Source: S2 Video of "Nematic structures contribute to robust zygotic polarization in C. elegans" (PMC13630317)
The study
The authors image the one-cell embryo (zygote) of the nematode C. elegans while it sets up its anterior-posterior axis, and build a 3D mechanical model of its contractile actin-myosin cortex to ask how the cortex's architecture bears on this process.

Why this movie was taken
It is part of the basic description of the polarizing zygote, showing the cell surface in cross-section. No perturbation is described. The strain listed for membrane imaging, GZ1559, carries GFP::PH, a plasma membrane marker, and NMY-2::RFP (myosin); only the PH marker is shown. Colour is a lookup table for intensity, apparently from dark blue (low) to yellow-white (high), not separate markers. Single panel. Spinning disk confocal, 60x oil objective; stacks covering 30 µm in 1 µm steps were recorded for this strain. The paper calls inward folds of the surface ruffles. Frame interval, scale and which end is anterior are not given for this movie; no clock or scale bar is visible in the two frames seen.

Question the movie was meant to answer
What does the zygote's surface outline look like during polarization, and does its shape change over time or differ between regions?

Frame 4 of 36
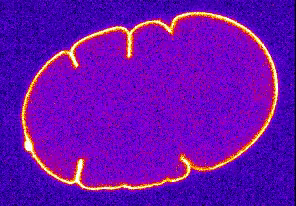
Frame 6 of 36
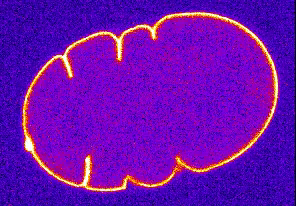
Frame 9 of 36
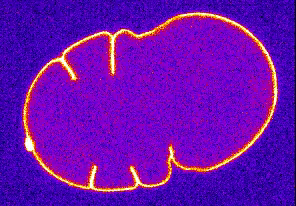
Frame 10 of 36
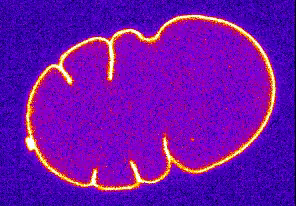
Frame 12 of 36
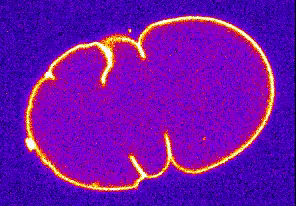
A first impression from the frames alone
The cap edge travels about twice as far on one flank, so an oblique boundary becomes a transverse furrow. Corrected by eye for the tilt of the cell, the two boundary ruffles start axially offset at frame 3, by somewhat under a tenth of cell length, with the first-flank one more posterior. By frame 15 they are nearly opposite each other, because the first-flank edge moved anteriorly about twice as far. My notes placed them in register from frame 4, which looks too simple. Axis convergence onto the long axis, helped by flow and pseudocleavage, is known in this embryo. Inference: the relaxing cue may have begun off-axis, and the ring may rotate into the transverse plane, which is mechanically cheapest. This would give a membrane-only readout of axis alignment.

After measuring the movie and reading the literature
A tilted cell boundary swings square
In one worm egg the edge of the smooth posterior region starts slanted and becomes square to the long axis while folds on the two sides of the cell drift in opposite directions, as the surface also does in a second egg whose polarity signal visibly starts on one side.

The C. elegans zygote polarizes when part of its contractile surface relaxes, normally at one end, and the rest flows away. If the relaxing site lies off the end, the embryo turns its polarity onto the egg's long axis: axis convergence, already known. Does unequal travel of two folds in a membrane movie show a small version of this?

What could not be tested comes first. The cue is invisible here, only one section is shown, and no centred-cue embryo is available for comparison.

The observation holds in this one embryo. After rotation onto the long axis, the top fold bordering the smooth posterior cap starts 21 px (8% of cell length) posterior to the bottom one at frame 3. They are level at frame 15, after travelling 42 and 20 px. Axis error would have to be 8-9 degrees, and although frames 10-14 show another section, frames 3 and 15 match in outline size.

Two details change its meaning. The top edge is not one fold: the original draws level by about frame 7, overshoots and flattens, and a new indentation restores part of the offset until frame 12. The asymmetry is also not confined to the edge. In frames 3-9, 3 of 3 fold pairs show opposite drift superimposed on expansion, with half-differences of 1.9-2.8 px per frame. This does not stay uniform: later the middle pair keeps 2.7 while the edge pair falls to 1.2, then about zero.

S3, one embryo with a visibly lateral centrosome, gives partial support. Its near edge leads, its far edge catches up, and the flanks counter-move. But automated tracking gives unequal values along the cell, for example 1.4 anterior and 5.4 middle, fading after frame 48. Opposite drift is therefore shared; a rigid slip of the whole cortex is not supported. The simulated movie with its cue at the bottom has the same boundary geometry by eye.

The best reading, at about 70%, is mild axis convergence from a cue slightly toward the bottom flank. Cue and mechanism are inferred. An off-centre contraction sink with a polar cue is the main rival.

The source paper explains axis convergence, and uses S2 to show ruffles; I found no measurement of this asymmetry in the passages read. Its figures could not be opened. Reymann 2016 describes reorientation after off-site cues; Bhatnagar 2023 could not be opened. What remains new is small: a slight misalignment and its correction, read from membrane folds, with first alignment before the deep two-sided furrow. The z-stacks recorded for this strain could settle it.

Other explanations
(a) Cue at the pole, with off-centre anterior contraction or stochastic foci pulling folds toward a sink on the lower flank (about 20%). For: lower folds converge toward about x = 150; fold replacement shows noisy contraction; the edge and middle pairs part company after frame 10. Against: same sign at 3 of 3 levels in frames 3-9. An off-axis cue also gives such a sink, so one section cannot separate them.
(b) Optical-section artefact or roll (about 7%). For: frames 10-14 are another section. Against: offset falls 21 to 4 px over frames 3-7 with stable hull and angle; a roll about the long axis would not move one flank forward and the other back.
(c) Fold switching alone (about 3%). For: one switch at frames 8-10. Against: the first fold was followed from frame 3 to 8 and levelled before the switch.
(d) Axis-tilt or drift error: excluded by measurement.

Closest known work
Nearest opened: source paper PMC13630317: same process and proposed boundary reorientation; differs in using a strongly lateral cue with PAR-2/centrosome markers. Also opened: PMC5117871, Reymann 2016: off-site cue embryos whose flow and filament alignment turn to the long axis; differs in cortical actin and large misalignment. PMC7848089 (searched within, only a reference returned). Not opened: Bhatnagar et al. 2023, Axis convergence in C. elegans embryos (not found in searches; known through the source paper and reply), probably the closest; Kimura & Kimura 2020, PMC7521852 (not in the open collection); PMC6803361 (abstract only; rotational flow at cytokinesis, different stage).
Left as new: an 8% misalignment and its correction read from membrane folds in one embryo shown as an ordinary example.

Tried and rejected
My earlier reading of a near-rigid slip of the whole cortex: dropped, because S3 is non-uniform and the main movie's edge and middle pairs diverge after frame 10. Locating the male pronucleus by smoothing: nothing interpretable before about frame 20. Perimeter-angle kymograph of S3: poor ellipse fit and a neighbouring embryo, replaced by flank kymographs. Automatic hull fit failed from frame 19 as the membrane dims.

